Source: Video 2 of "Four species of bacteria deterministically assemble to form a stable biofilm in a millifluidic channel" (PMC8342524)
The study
The authors mix Bacillus thuringiensis (Bt), Pseudomonas fluorescens (Pf), Kocuria varians (Kv) and Rhodocyclus sp. (Rh), inject them into a PDMS-and-glass channel (1 mm x 1 mm x 30 mm) fed with medium at 1 mL/h at 30 °C, and follow the attached community by time-lapse microscopy.

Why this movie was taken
It is part of the basic description of the four-species community. Left panel: bright field, where biomass absorbs or scatters light and looks darker. Right panel: synchronized fluorescence overlay of Bt-FAST (green) and Pf-mCherry (red); overlap looks yellow. Kv and Rh carry no fluorescent label. Focus is on the bottom surface, but epifluorescence collects signal from the whole channel height. The view runs from the channel side wall (left) towards the middle, about 430 x 330 µm per panel. Recording starts right after injection and lasts about 37 h, normally one frame per 10 min. Display settings are chosen to expose mCherry better in the second half; Video 1 is the same recording with other settings. No clock or scale bar in the frames shown.

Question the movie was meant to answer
How do the amount and the position of attached bacteria, and of each labelled species, change over time under flow?

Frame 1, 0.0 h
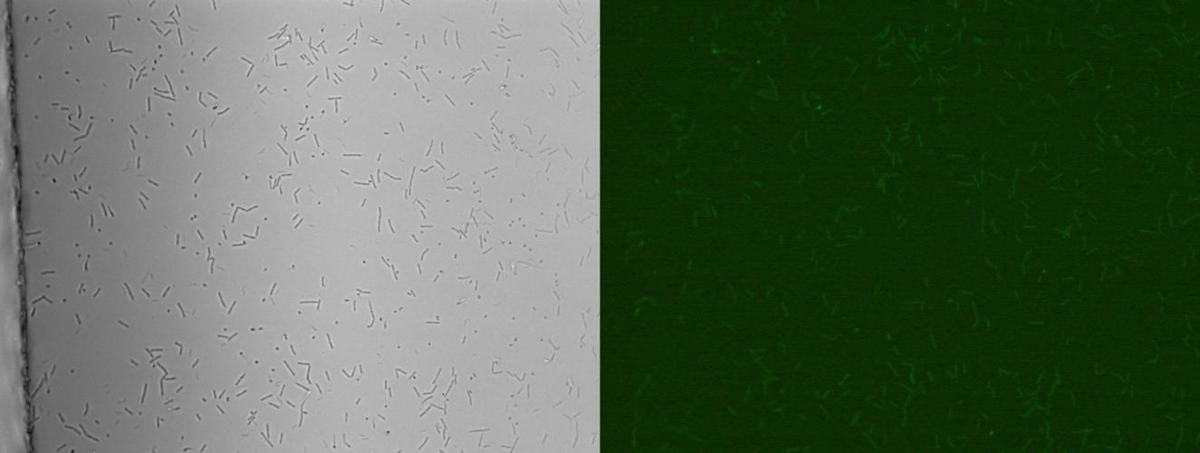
Four bacterial species share a channel in which attachment decides who stays. At 1 mL/h the 30 µL volume is replaced about every two minutes, far faster than any of them can divide, so a lineage persists only by sticking to a wall or to other cells. Attached cells can then grow on the medium flowing past, build matrix and shelter one another, while shear removes what is loosely held and dense layers use up oxygen and nutrients. The experiment asks how total biomass and the shares and positions of Bt and Pf change under these pressures.

At this moment the community is an inoculum, not yet a biofilm. Single cells and short chains lie scattered over the bottom with bare surface between them, and no clusters have formed. The long rods, often joined end to end and kinked at the junctions, match the faint Bt-FAST signal, so Bt is the most conspicuous early settler. Most of the small dots carry neither label and are probably Kv cocci, though Rh cells or rods standing on end could look similar. Pf is also present: with the brighter mCherry settings of Video 1, the same recording shows roughly a hundred short Pf cells across the bottom, too dim to stand out here. One frame cannot show which cells are firmly attached.

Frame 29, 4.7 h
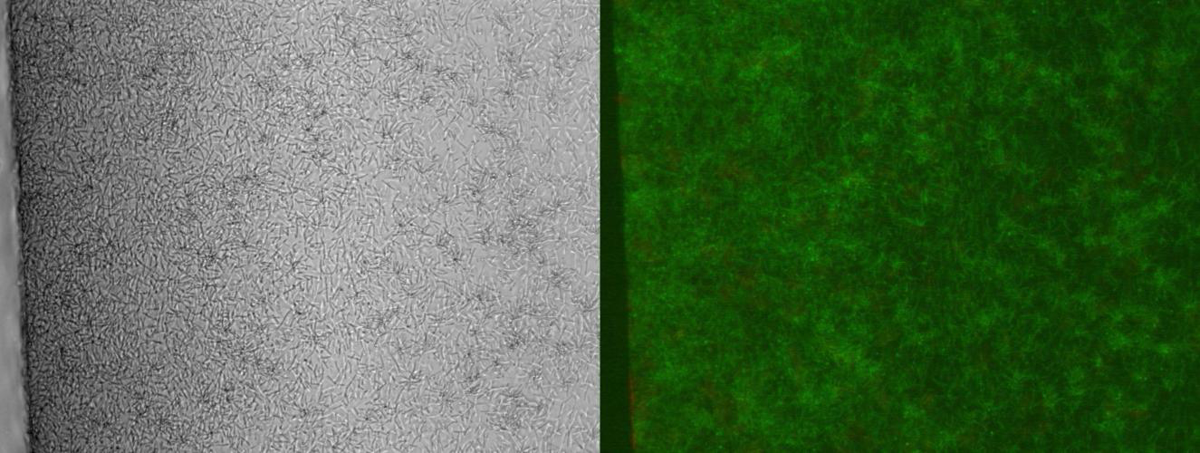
Bt takes over the bottom surface within five hours, and it does so partly by building on another species. Bt rods multiply about 2.5-fold in the first 50 minutes, through division plus capture from the flow. From about 1.5 to 2.3 h they radiate in small stars, and the centres of these stars are the unlabelled dots that were already stuck down at the start. These dots are probably Kv: the same study describes Bt asters forming around Kv clusters at about two hours, and Bt grown alone spreads with few such stars. Kv thus probably serves as an anchor on which Bt rods hold against the flow. After 3 h the gaps fill, and by 4.7 h most asters near the side wall have merged into a dense layer. Shear is lowest in that corner, so fewer daughters are probably lost there.

Bt-FAST rises in the same places, consistent with more Bt, although arrival of the added fluorogen could contribute. Pf grows at the same time in its own way. Its scattered founders become roughly a hundred compact clusters among Bt and along the wall, appearing only as weak patches at these settings but distinct in Video 1. Rh cannot be distinguished among the rods.

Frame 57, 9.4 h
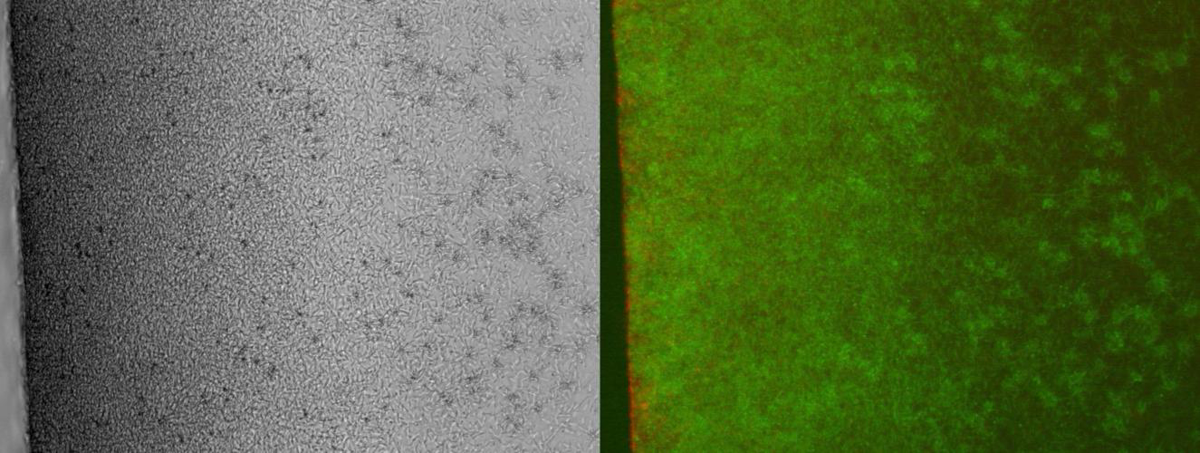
Pf is now emerging as the second player, while Bt stops spreading and consolidates its carpet. Up to about 6 h, Bt rods fill the remaining gaps into a fine, tightly packed layer. From about 7 h, Bt-FAST brightens and evens out mainly in the wall half, where biomass also absorbs more light, so the layer is probably thickening there. Toward the middle, the Bt asters and their light-absorbing cores keep their positions and stand out as compact patches, so they are firmly anchored; stronger shear may limit growth between them.

Pf-mCherry strengthens along the side wall from about 6 h, lining most of it by 9.4 h. The separate Pf clusters meanwhile blend into a diffuse signal over the whole field. It climbs steadily from about 6 h, roughly doubling between 6 and 9 h even in the thinly colonised middle, and becomes obvious at these settings only after 8 h. Because it covers that middle without resolved cells, some Pf probably lies above the focal plane, perhaps on the ceiling. Pf division is the likely cause, but mCherry accumulation and oxygen-dependent maturation could contribute. Overlap with Bt-FAST therefore does not prove intermixing.

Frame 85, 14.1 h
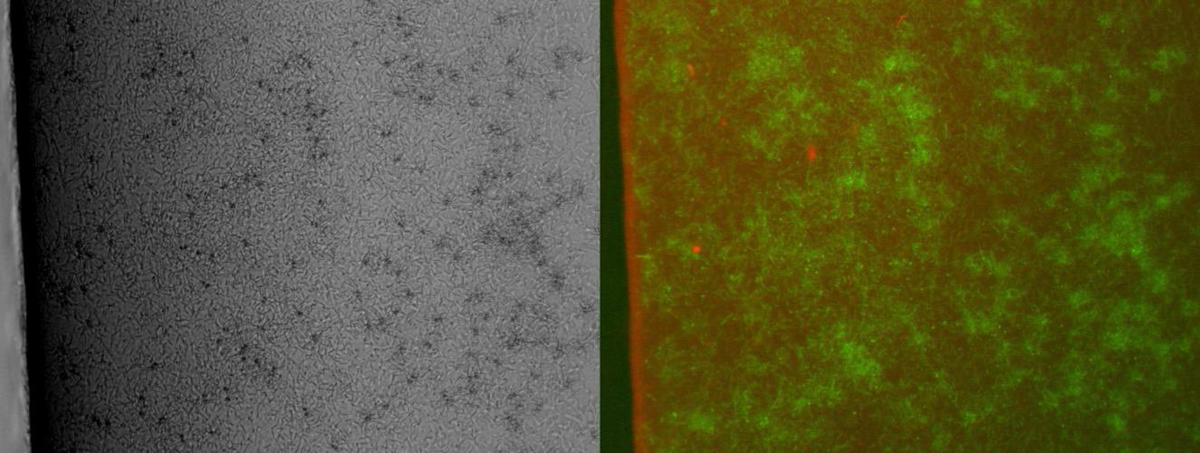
The community is shifting from Bt dominance toward a mixed biofilm, as Pf gains while Bt's even layer weakens. Between 9.4 and about 13 h, Bt-FAST falls by a quarter to a third near the wall, while the middle hardly changes. Bt now stands out as patches, and the asters toward the middle keep their positions and brighten slightly by 14.1 h, so anchored Bt persists. Rods still cover the bottom in bright field, so wholesale detachment is unlikely. Thinning of upper layers, lower FAST expression, cell death and limited fluorogen could each explain the fading. FAST itself fluoresces without oxygen (PMC6037777), so low oxygen would act through the cells, not the tag. A related study with these four species reports that the early Bt and Pf peaks were interpreted as responses to oxygen depletion (PMC9307998); nothing here measures oxygen.

Diffuse Pf-mCherry rises until about 11.5 h and then levels off, which fits slower Pf growth or mCherry that cannot mature in low oxygen. The wall lining becomes a continuous, thicker band by 13–14 h. Sharp Pf spots appear from 10.9 h; some stay put, others vanish between frames, consistent with detachment. The middle absorbs more light even without matching Bt gain, so Pf or unlabelled species are probably adding biomass.

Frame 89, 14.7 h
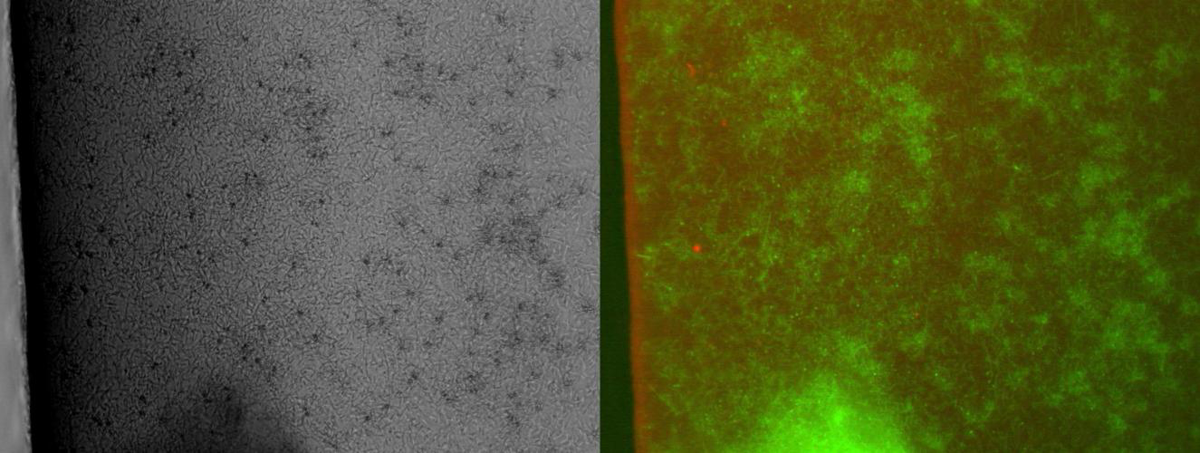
A large Bt-rich aggregate enters the community at 14.7 h, making transport of ready-formed biomass a second way, besides local division, for Bt to reach this site. The mass is about 100 µm across, brighter in Bt-FAST than any local patch and dark in bright field, yet absent ten minutes earlier; growth could not build it that fast. It was probably shed by biofilm upstream, though an attached flap or streamer could have swung into view. Its blurred outline suggests that it stands well above the carpet. At a mean flow near 0.3 mm/s, a freely drifting mass would cross the view in a second or two, so it is more likely snagged or slow-moving; one frame cannot show lasting attachment.

The resident carpet changes little: Bt clusters keep their places, and the Pf wall lining and diffuse signal stay similar. One Pf spot disappears by 14.2 h while the one nearer the wall holds on.

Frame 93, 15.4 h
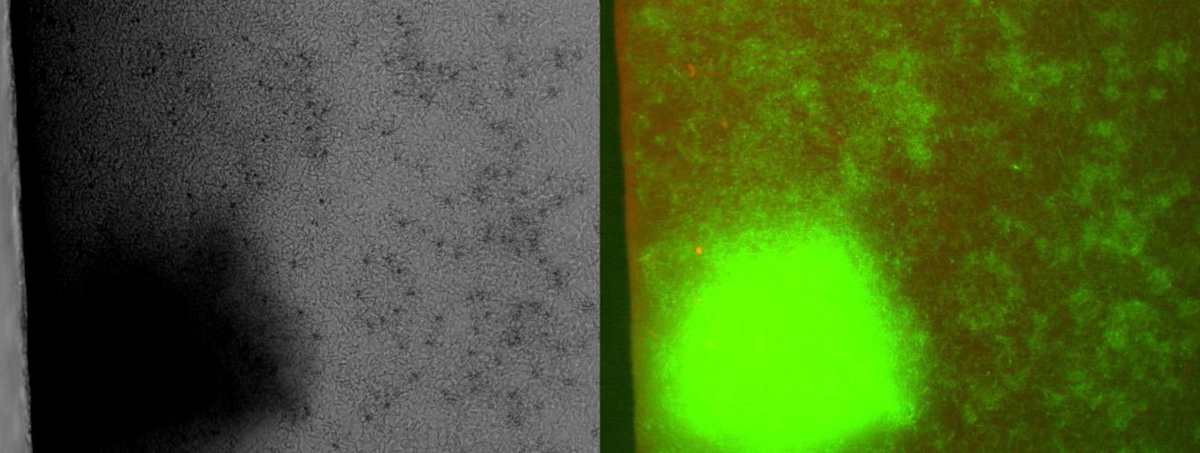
The Bt-rich aggregate is creeping along the channel near the side wall, and it is probably still held by matrix rather than drifting free. Its front advances in every frame, by about 100 µm in 40 min, with roughly half of that in the last ten minutes. That is thousands of times slower than the mean flow. By 15.4 h a rounded rear margin appears in Bt-FAST, which favours a body moving or deforming under shear over growth alone, though rearrangement and new captures may add to it. The earlier 100 µm estimate covered only its leading part: the mass is about 180 µm wide.

It blocks almost all bright-field light and its Bt-FAST saturates, so it is thick, but its Pf or unlabelled content cannot be judged. The carpet beneath is hidden. Beside it, Bt clusters toward the middle hold their positions, and the Pf spot near the wall stays put as the mass reaches it, gaining overlap with Bt-FAST. Its passage has therefore not visibly scraped away these neighbours.

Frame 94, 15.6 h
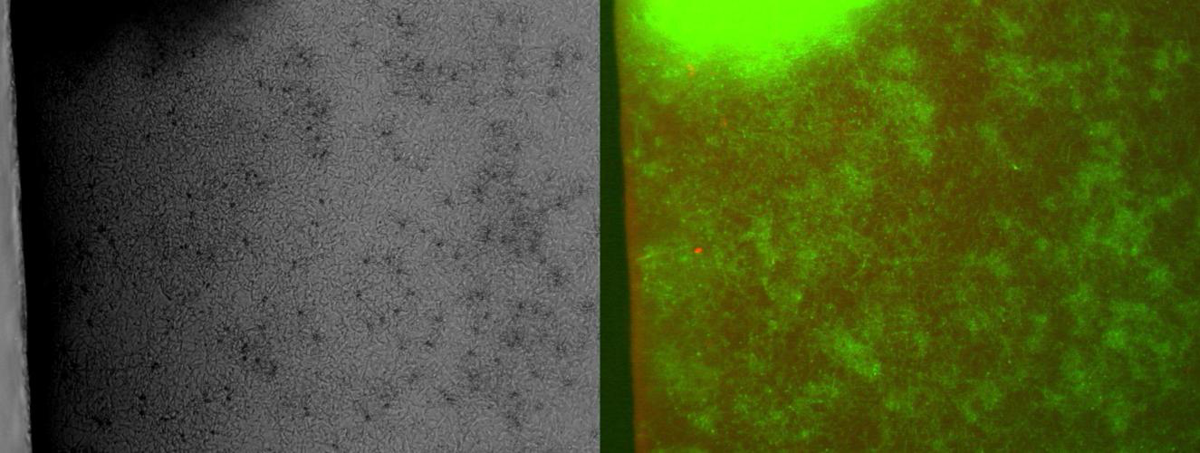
The Bt-rich aggregate is leaving this part of the biofilm without having settled. Its rear margin advances about 270 µm in ten minutes, roughly five times the front's previous advance, and only its trailing end remains beside the side wall. The mean speed is still hundreds of times below the flow, so the mass probably slips and re-catches as matrix tethers stretch or break, although one interval cannot separate a sudden jump from a steady slide.

The uncovered bottom still carries a continuous rod carpet with Bt patches, bare of any obvious scar or thick deposit. The mass therefore probably rode above the carpet or held it only weakly. Fine curved strands there may be Bt chains, but whether they are new is unclear. The Pf spot remains in place and loses its Bt-FAST overlap, so the overlap noted at 15.4 h was mostly light from the mass, not Bt joining Pf. Bt clusters toward the middle stay anchored.

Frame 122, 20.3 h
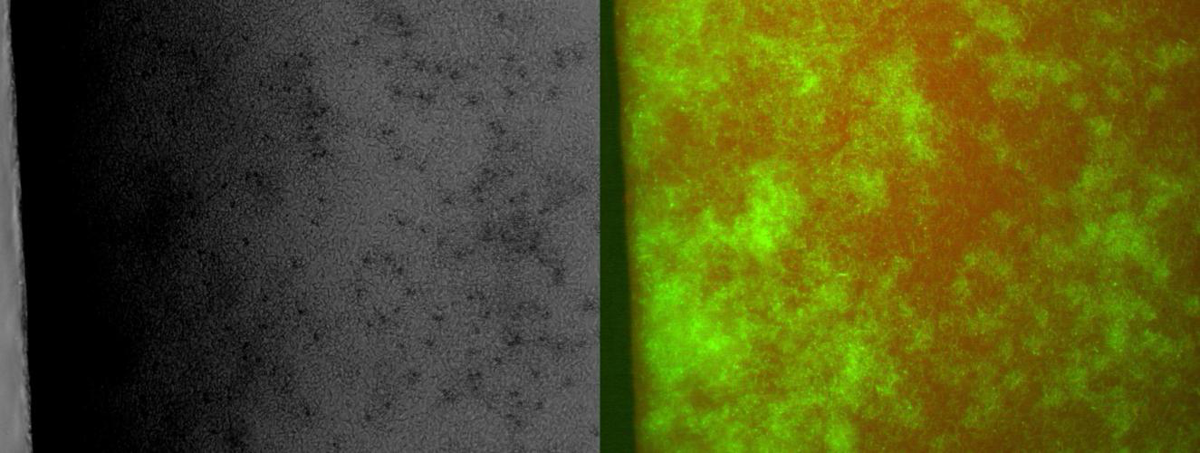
Both labelled species are gaining again, and the biofilm is thickening inward from the side wall. The large aggregate is gone by 15.7 h. A smaller, blurred Bt-rich patch then appears beside the wall and creeps about 80 µm in the same direction between 16.1 and 17.1 h before coming to rest, so soft Bt material still slides along the corner and can lodge there. Bt-FAST patches in the wall half brighten, broaden and begin to merge, especially from 17.9 h. Bright-field absorption spreads over the same region, supporting real biomass gain rather than more fluorogen alone. Bt's earlier fading was therefore reversible at the level of the layer, either because cells recovered or because survivors regrew. Local growth in the low-shear corner is likely; cells left by the aggregate or captured from flow may contribute.

Several wall-side patches change shape between frames, and one blurs into its surroundings after 18.8 h, suggesting soft upper layers that shear rearranges. Toward the middle, Bt clusters stay anchored and change less.

Diffuse Pf-mCherry, which had dipped slightly, climbs fastest after 18.8 h and shows most between Bt patches, though bright Bt-FAST could mask Pf elsewhere. Its lack of resolved cells still fits Pf above the bottom. The persistent Pf spot is gone by 16.9 h, probably detached, so its attachment was long but not permanent.

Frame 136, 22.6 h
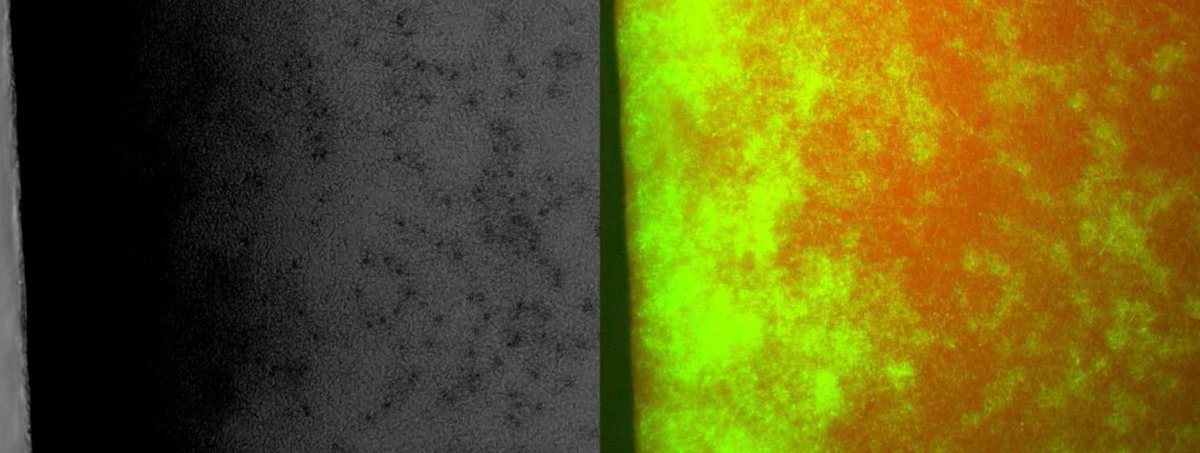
Bt is consolidating the side-wall corner into a thick band while Pf gains across the field, so the community is becoming more clearly zoned. The separate wall-side Bt patches merge between 21.1 and 22.6 h into a nearly continuous band roughly 130 µm wide, with Bt-FAST saturating in places. The bright-field zone that blocks nearly all light widens from about 60 to 100 µm, so biomass is accumulating there. Low shear probably lets the layer retain daughters and captured cells, and the thicker layer should slow the flow beside it further.

Bt does not advance everywhere: at the band's inner edge some patches thin and break up, probably through loss of soft upper layers or lower FAST signal. Toward the middle, Bt clusters keep their positions without clear growth.

Diffuse Pf-mCherry rises steadily through the whole interval, strongest just beyond the band. Bt-FAST areas also shift toward overlap, so Pf is probably increasing there too, perhaps at another height. Competition between the two species remains unproven.

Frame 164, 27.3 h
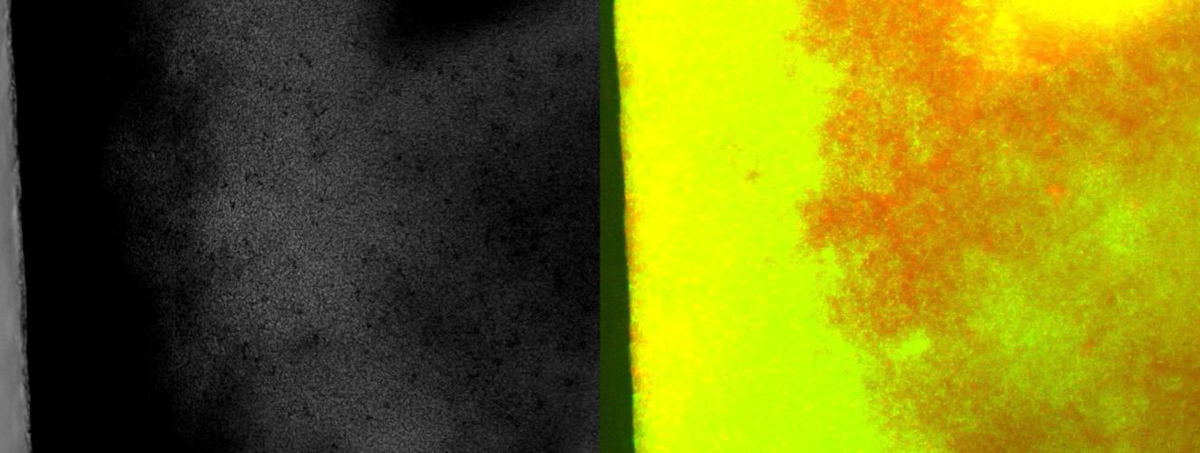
The wall band first builds up, then loses its overhead biomass, just before a huge mixed mass passes. By 24.9 h the Bt patches fuse into a nearly unbroken band, about 130–180 µm wide by 27.3 h, and its opaque zone reaches about 140 µm. Strong Bt-FAST and Pf-mCherry overlap suggests that Pf gains there too, though saturation hides further change and different heights can still overlap.

From 25.4 h light passes again, first along one stretch and by 26.1 h along the whole band, leaving an opaque zone of only 60–95 µm. Bt-FAST at the bottom keeps its outline and diffuse Pf-mCherry falls slightly just beyond it. Shear therefore probably stripped overhead biomass while the Bt-rich base held. Granular Pf signal then appears there, so some Pf may lie near the bottom.

At 26.1 and 26.3 h a mass rich in both labels fills more than half of the area beyond the band and blocks its light. It was absent ten minutes earlier, so it was carried in, probably shed from thick biofilm elsewhere. By 26.5 h most of it is gone and the anchored clusters reappear beneath. A remnant stays near one end and shifts toward the middle by 27.3 h, while diffuse Bt-FAST and absorption spread there again, too quickly for growth alone.

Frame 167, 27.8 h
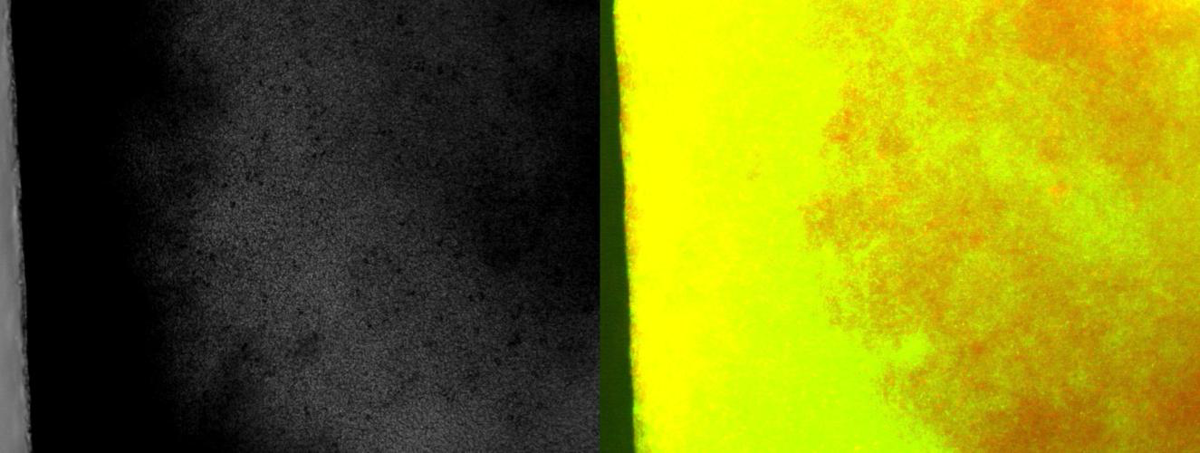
The biofilm beside the wall band is regaining a Bt-rich cover within half an hour of being thinned, while the band's base holds. Diffuse Bt-FAST spreads over the zone where granular Pf stood out, mostly between 27.5 and 27.6 h, and stretches of that zone also absorb somewhat more light. This is probably biomass arriving or folding over from above, since it spreads too fast for division alone; a change in FAST brightness could add to it. The Pf grains are therefore more likely veiled than replaced.

The dense mixed aggregate creeps out of view along the channel, shifting toward the middle, and is gone by 27.8 h. Because the Bt-FAST veil outlasts it, glare from the aggregate is not the main source; it may have shed or dragged soft material.

Pf-mCherry overlap widens across the band, suggesting more Pf there, at an unknown height. The band's inner edge, one small Bt cluster and the Pf spot beyond it stay put, so attachment at the bottom outlasts the shifting material above.

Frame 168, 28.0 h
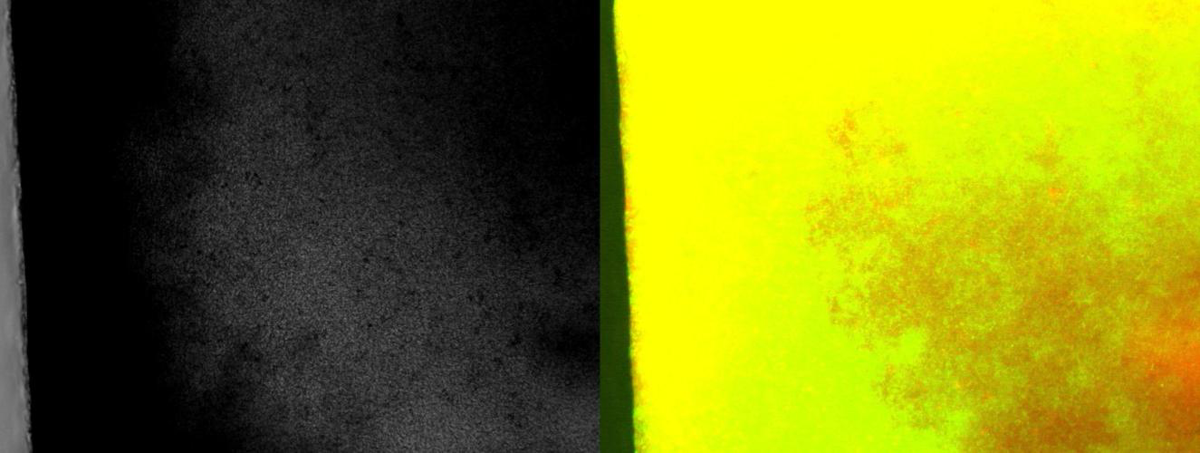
A thick, mixed cover is moving in over the biofilm from one end of the view, while the attached layer beneath keeps its pattern. Within ten minutes, strong Bt-FAST and Pf-mCherry overlap extends from the wall band well toward the middle, and bright-field absorption rises there too. That supports real added biomass rather than brighter FAST alone. The spread is too fast for division; a Bt-rich aggregate or flap sliding overhead is likelier, and its smooth blur fits material above the focal plane.

The Pf-rich area at that end loses its contrast, probably because it is masked or displaced. Farther along, toward the middle, a compact, light-blocking Pf-rich patch becomes prominent; it could have moved in or been rearranged from nearby biomass. The small Bt cluster, the persistent Pf spot and the exposed parts of the band's inner edge hold position, so the incoming cover has not visibly scraped them away. Whether it stays attached is unknown.

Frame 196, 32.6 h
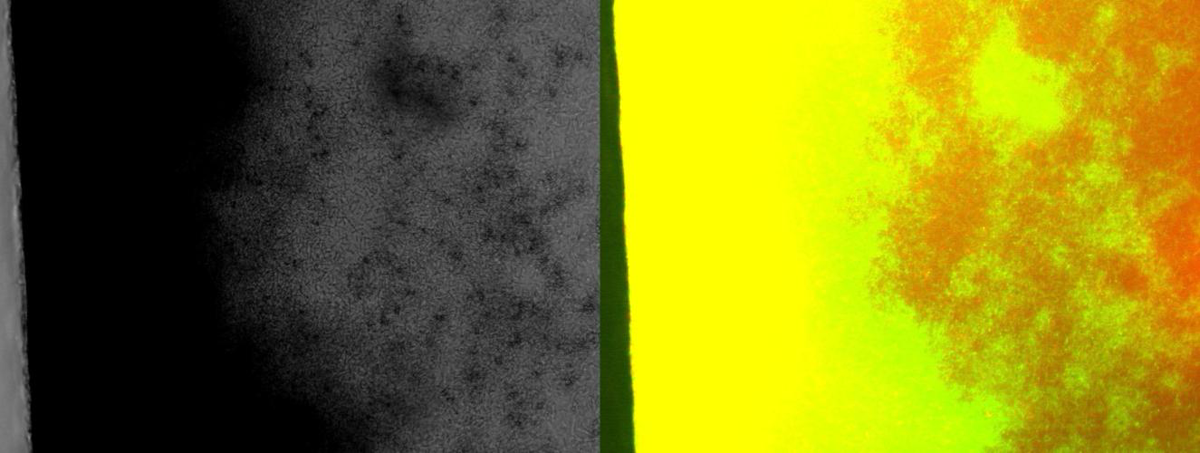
The loose cover fails to settle, while the attached community beneath it survives and the wall band grows inward again. By 28.8 h the cover has gone, light passes through the middle, and the Bt clusters reappear there as a network that absorbs light and matches Bt-FAST. They keep their arrangement through 32.6 h, even after a Bt-rich mass more than 200 µm across shades the middle at 31.3 h and is mostly gone ten minutes later. The clusters are therefore firmly anchored, and what passes over them is transient.

Pf-mCherry is strong between the clusters once unmasked, holds until about 31–32 h in much of the area, then eases as Bt-FAST gains slightly. Light passes easily through these Pf-rich gaps, so Pf there is probably a thin layer or spread through the channel height rather than a thick mat.

The wall band's opaque zone widens steadily from about 100 to 145 µm, most of it before 31.3 h, and absorbs the small Bt cluster at its inner edge. Growth sheltered from shear, plus captured cells, could supply this. Bt-rich arrivals continue: one touches the channel middle at 32.3 h and is gone by 32.5 h, and at 32.6 h another, about 75 µm across, lies over the middle. It was absent ten minutes earlier, so it was probably carried in.

